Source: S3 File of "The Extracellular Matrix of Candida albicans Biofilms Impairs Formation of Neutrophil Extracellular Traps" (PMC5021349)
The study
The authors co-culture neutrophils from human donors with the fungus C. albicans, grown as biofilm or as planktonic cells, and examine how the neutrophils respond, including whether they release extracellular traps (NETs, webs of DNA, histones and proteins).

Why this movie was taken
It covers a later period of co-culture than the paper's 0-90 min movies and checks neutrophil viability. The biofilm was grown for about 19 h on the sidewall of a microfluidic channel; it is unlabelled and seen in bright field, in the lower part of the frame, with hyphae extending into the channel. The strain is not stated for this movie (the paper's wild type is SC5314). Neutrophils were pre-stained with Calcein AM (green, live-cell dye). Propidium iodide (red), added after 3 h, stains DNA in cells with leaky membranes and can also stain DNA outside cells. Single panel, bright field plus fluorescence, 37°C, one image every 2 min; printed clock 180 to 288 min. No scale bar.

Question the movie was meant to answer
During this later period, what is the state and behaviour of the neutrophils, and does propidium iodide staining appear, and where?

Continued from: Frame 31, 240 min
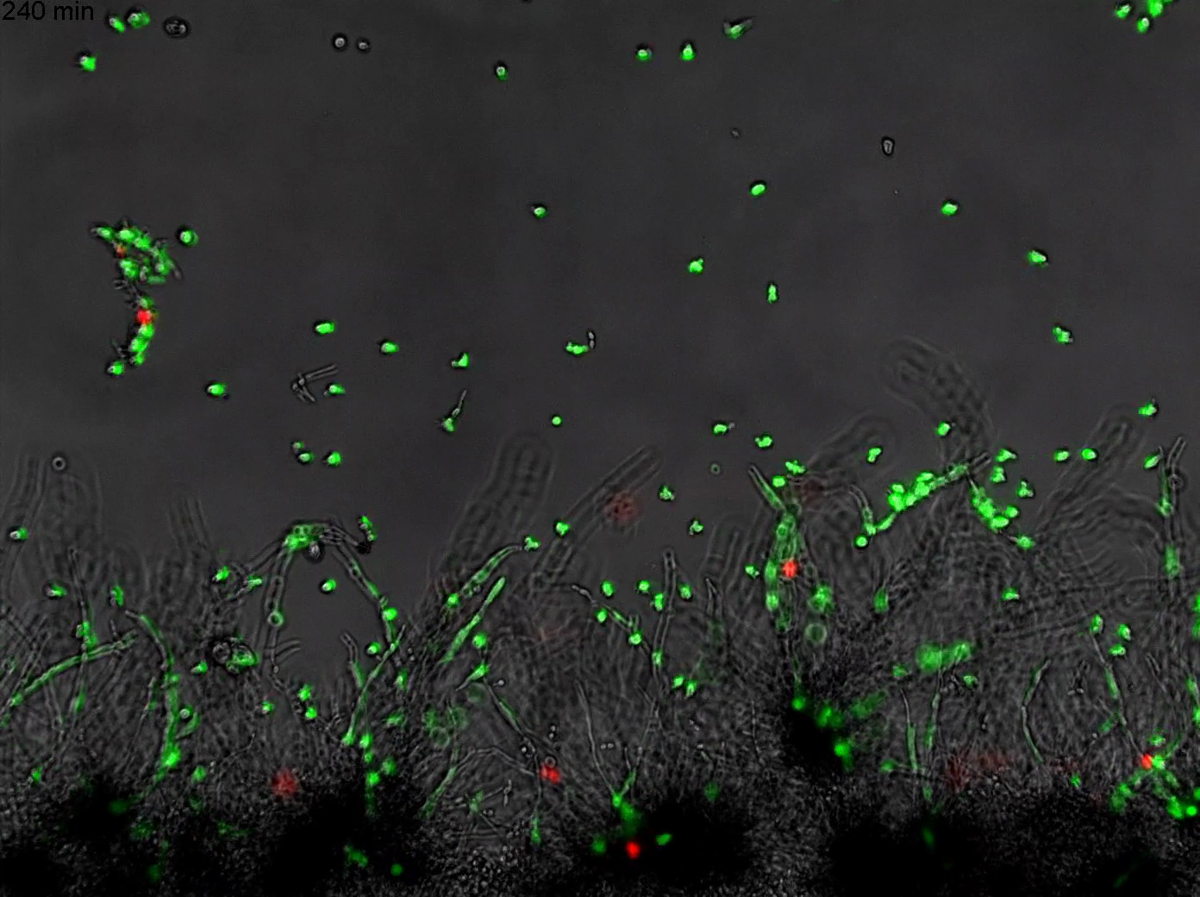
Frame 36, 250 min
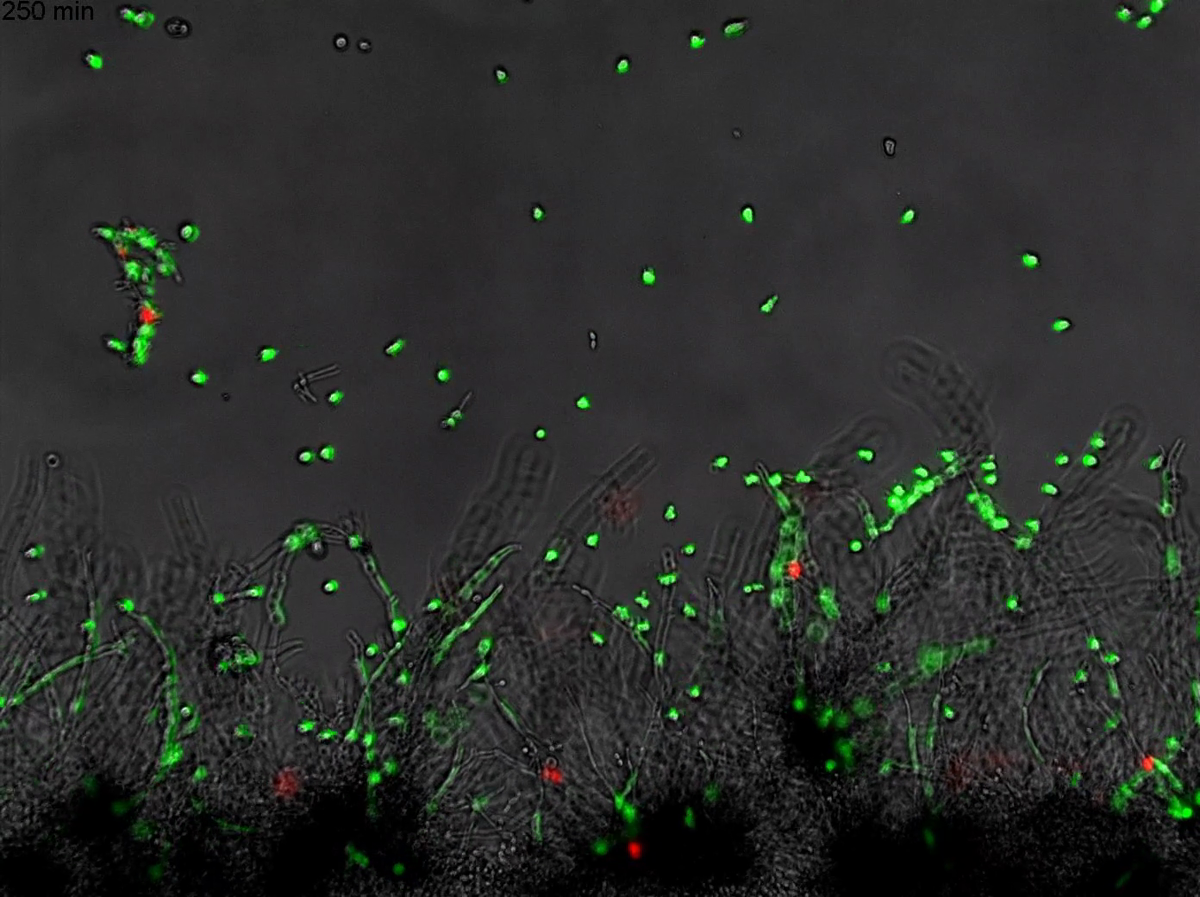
Neutrophils keep visiting the projecting ends of hyphae, so recruitment remains active after four hours, but not every visit becomes a hold. Beside the slanted hypha, the dispersed group reassembles: one cell from the channel side climbs onto the shaft just behind the tip at about 248 min and by 250 has crossed to the other side, while two others remain close and one of them settles against the shaft. Two cells from the channel gather at the exposed end of the angled hypha, beside its lobed sheath. A third joins two cells beside a neighbouring projection. Exposed ends may be favoured because channel cells meet them first, although local chemoattractants could add to this.

Several channel cells still drift along and toward the biofilm, but two neighbours far from it move apart in opposite directions, so flow alone cannot explain their movement. The neutrophil that touched the small unlabelled body moves on and leaves it behind: contact did not become engulfment, even for a small object.

Propidium iodide keeps its main sites, without a clear new permeable cell or spreading web; crowding at hyphal tips has not brought visible lysis.

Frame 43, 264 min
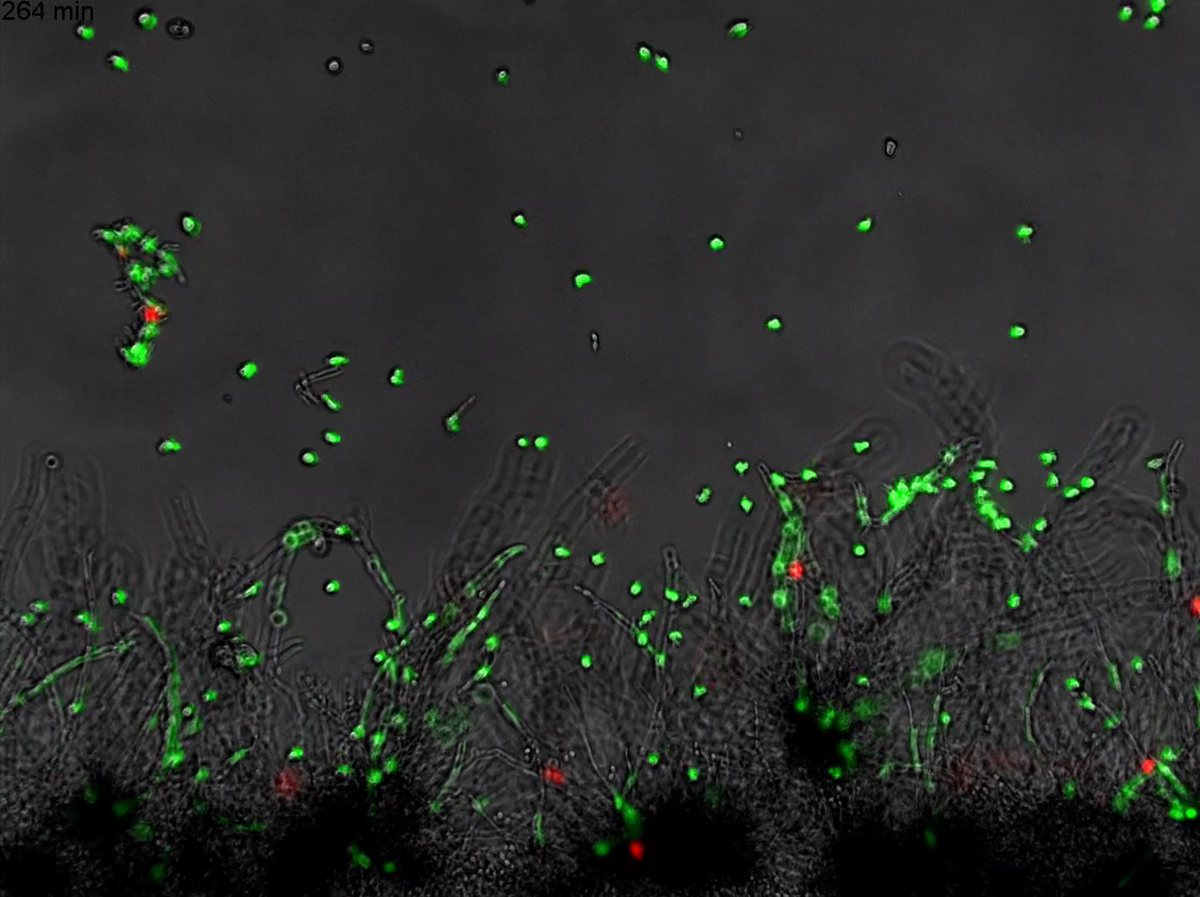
Most neutrophils remain motile and membrane-intact at 264 min, but propidium iodide (PI) now marks two new sites. At the edge of the field, within the upper biofilm, Calcein has faded by about 254 min, a faint PI signal appears at 256, briefly coincides with a trace of Calcein at 258, and is bright by 260; a neutrophil has probably become leaky there, although most of it may lie out of view. Within the mat, a broad, faint patch appears abruptly at 262 where none was detectable before. It looks like a discrete cell out of focus, though released DNA is possible. The older sites persist.

A third cell may be failing: a spindle-shaped neutrophil beside the tip of the upright hypha near the field edge loses about half its Calcein from 250 to 264 min, while free cells keep theirs. It still excludes PI.

On the angled hypha, the engaged cells bunch into a denser mass and bare the tip, again suggesting contraction and cell-cell adhesion. On the arched hypha, Calcein comes to outline several round, dark profiles at 258 min. A similar ring has sat on its lower limb for much of the time since 212, so these are probably fungal segments wrapped by neutrophil cytoplasm, and all exclude PI. Recruitment continues: two neutrophils now contact the branched fragment.

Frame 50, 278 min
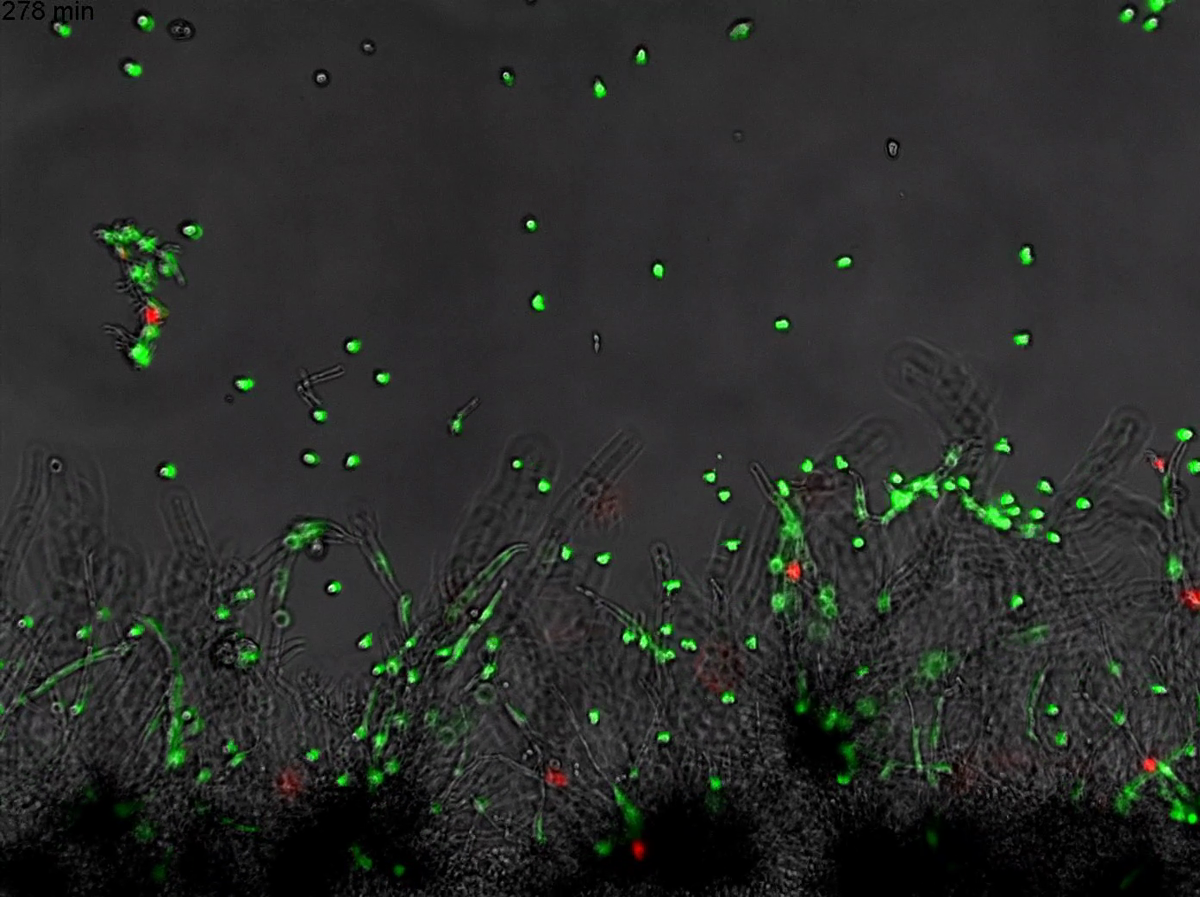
The fading, spindle-shaped neutrophil beside the tip of the upright hypha near the edge of the field dies during this interval. Propidium iodide (PI) is first faint in it at about 272 min; by 278 its Calcein is nearly gone, its refractile content has shrunk, a thin pale remnant has unfolded, and PI is strong. Losing Calcein over many minutes before admitting PI fits failing membrane integrity. The signal stays within a cell's width, so PI reaches the DNA without a visible NET; necrosis or late apoptosis are possible, as is early NETosis. Calcein-bright neighbours remain beside it.

The other new PI sites also develop. The edge site roughly doubles in visible extent by 276 min and becomes ragged, which could be nuclear swelling, limited DNA release or the body sliding into view. The patch in the mat brightens until about 270 and then levels off, as expected for one leaky cell out of focus.

On the arched hypha, a neutrophil crawls along the filament onto the existing group; the dark-centred profiles there remain, still without PI. Cells pack into a row on the hypha beside the angled one, while one leaves the branched fragment. Free neutrophils now crawl more slowly and look rounder: a typical 2-minute step falls from about 0.4 to 0.25 of a cell diameter, perhaps from waning activation or fuel. Death remains scattered, not propagating.

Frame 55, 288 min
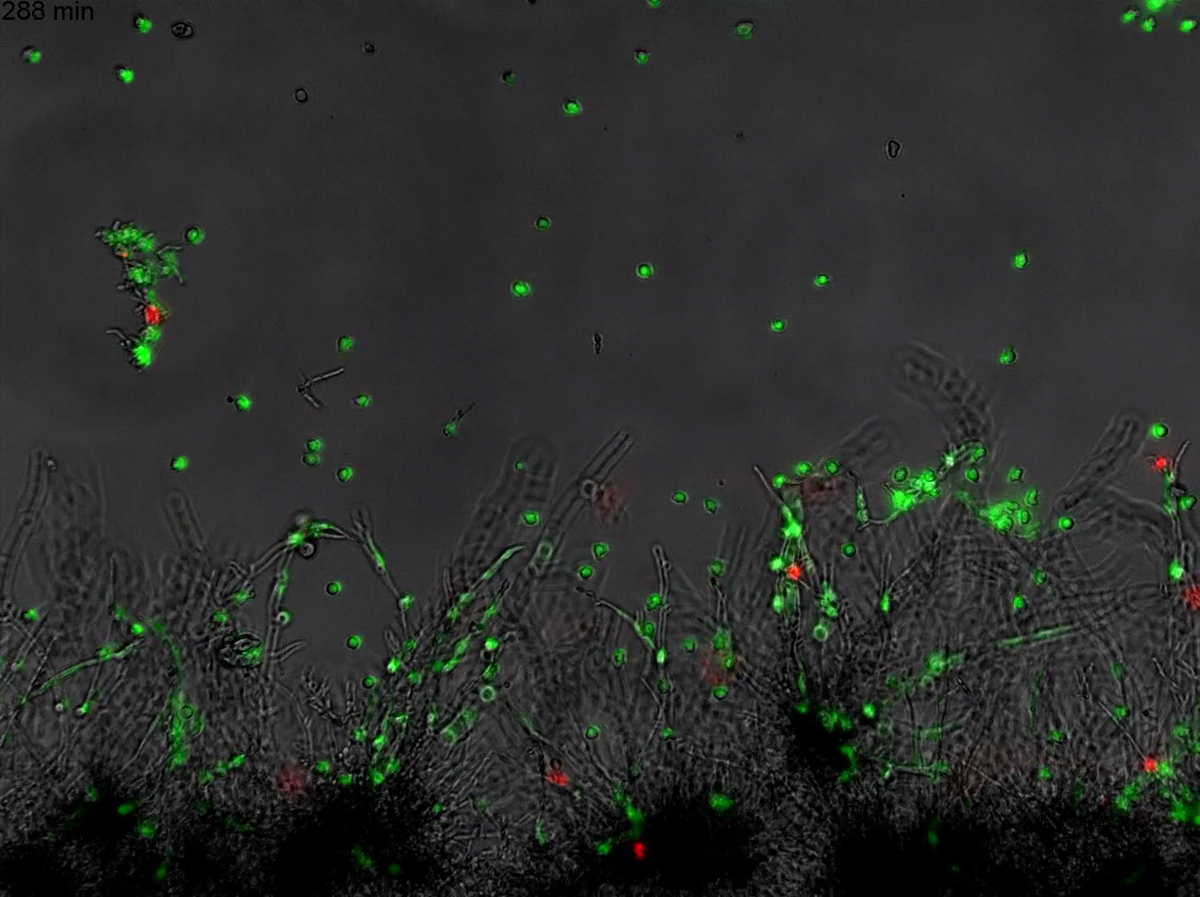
Most neutrophils remain Calcein-positive at 288 min, and the free ones still move, though slowly. Calcein turns dimmer and ring-like across the field between 284 and 286 min, while fungal outlines also change, so this is a focus shift, not mass rounding or leakage.

Before that shift, neutrophils on the hypha beside the angled one draw their row into a clump by 284 min, leaving only thin cover where it had linked with the neighbouring mass; cortical contraction and cell-cell adhesion probably drive this. The last cell on the branched fragment withdraws, another reversible contact. One Calcein-negative channel body travels more than a cell length while similar particles stay still. It may be a poorly stained neutrophil that excludes propidium iodide (PI), but its outline stays round, so passive drift is equally possible.

The recently dead cell beside the upright hypha's tip gains PI along its thin remnant until the stain spans about one cell length, without an expanding web. The edge site and the patch in the mat persist without growing, and no new PI site is clear. After nearly five hours, detectable death is sparse, although DNA hidden in the dense mat cannot be excluded.

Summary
Human neutrophils patrol a *C. albicans* biofilm too large to ingest, repeatedly gripping hyphae, spreading, contracting and letting go. At 180 min most retain Calcein and many already sheathe hyphae; a few compact propidium iodide (PI) sites mark earlier deaths. From 188 to 250 min, free cells crawl, join groups at hyphal tips and make fresh contacts. Many contacts reverse within minutes: cells leave an upright hypha in mid-biofilm by 208 min and partly return by 212, while the group beside the slanted hypha disperses and reassembles. Other coverage lasts, notably on the angled hypha, where the sheath becomes lobed by 228 min and bunches by 264, probably through cortical contraction and cell-cell adhesion. From about 256 min a few cells die, and after 264 the free cells crawl more slowly and look rounder. At 288 min, most neutrophils remain Calcein-positive. The change to ring-like Calcein at the end is a focus shift.

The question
The movie answers this partly. Viability and behaviour are clear: from 180 to 288 min most visible neutrophils retain Calcein, and they crawl, adhere, cluster and detach, slowing late. PI staining does appear, but sparsely: older sites in the biofilm and detached cluster (180 min), then three new ones, all still present at 288. One is at the field edge (about 256 min) and doubles in visible extent by 276. One is a broad, out-of-focus patch in the mat (262). One is a neutrophil beside the tip of another upright hypha, near the field edge, which loses Calcein from about 240 min and takes up PI from 272 to 278. I saw no expanding web, and the streaky patch in the mat fades rather than spreads. Absence of NETs is not proven: limited DNA release at the edge site is possible, dense fungus may hide DNA, and the movie has no histone or elastase stain, or NET-inducing comparison.

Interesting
Hyphae grow, but slowly. The loose branched fragment, often free of neutrophils, lengthens its longest arm by about half a neutrophil diameter in 108 min and starts a new outgrowth. Hyphae in Spider medium at 37.5°C extend about 0.42 µm/min (PMC7643834), which would add several neutrophil diameters. Nutrient limitation, or secreted neutrophil products, might restrain it. Moderately sure for this fragment, less for the mat, where focus varies. Test: measure tips with and without neutrophils, in fresh medium.

Contacts are often reversible, even on small targets; the cell that touched a yeast-like body left it by 250 min. Fungal surface masking or incomplete activation could explain this. Confident of the release, unsure why. Test: expose β-glucan or block CR3, then measure contact duration.

Dead cells are neither cleared nor visibly followed by death in their neighbours. The main compact PI sites persist for 108 min beside live cells. Neutrophils may ignore corpses, or strong adhesion may prevent removal. Confident of persistence, tentative about mechanism. Test: add macrophages, and stain phosphatidylserine and histones.

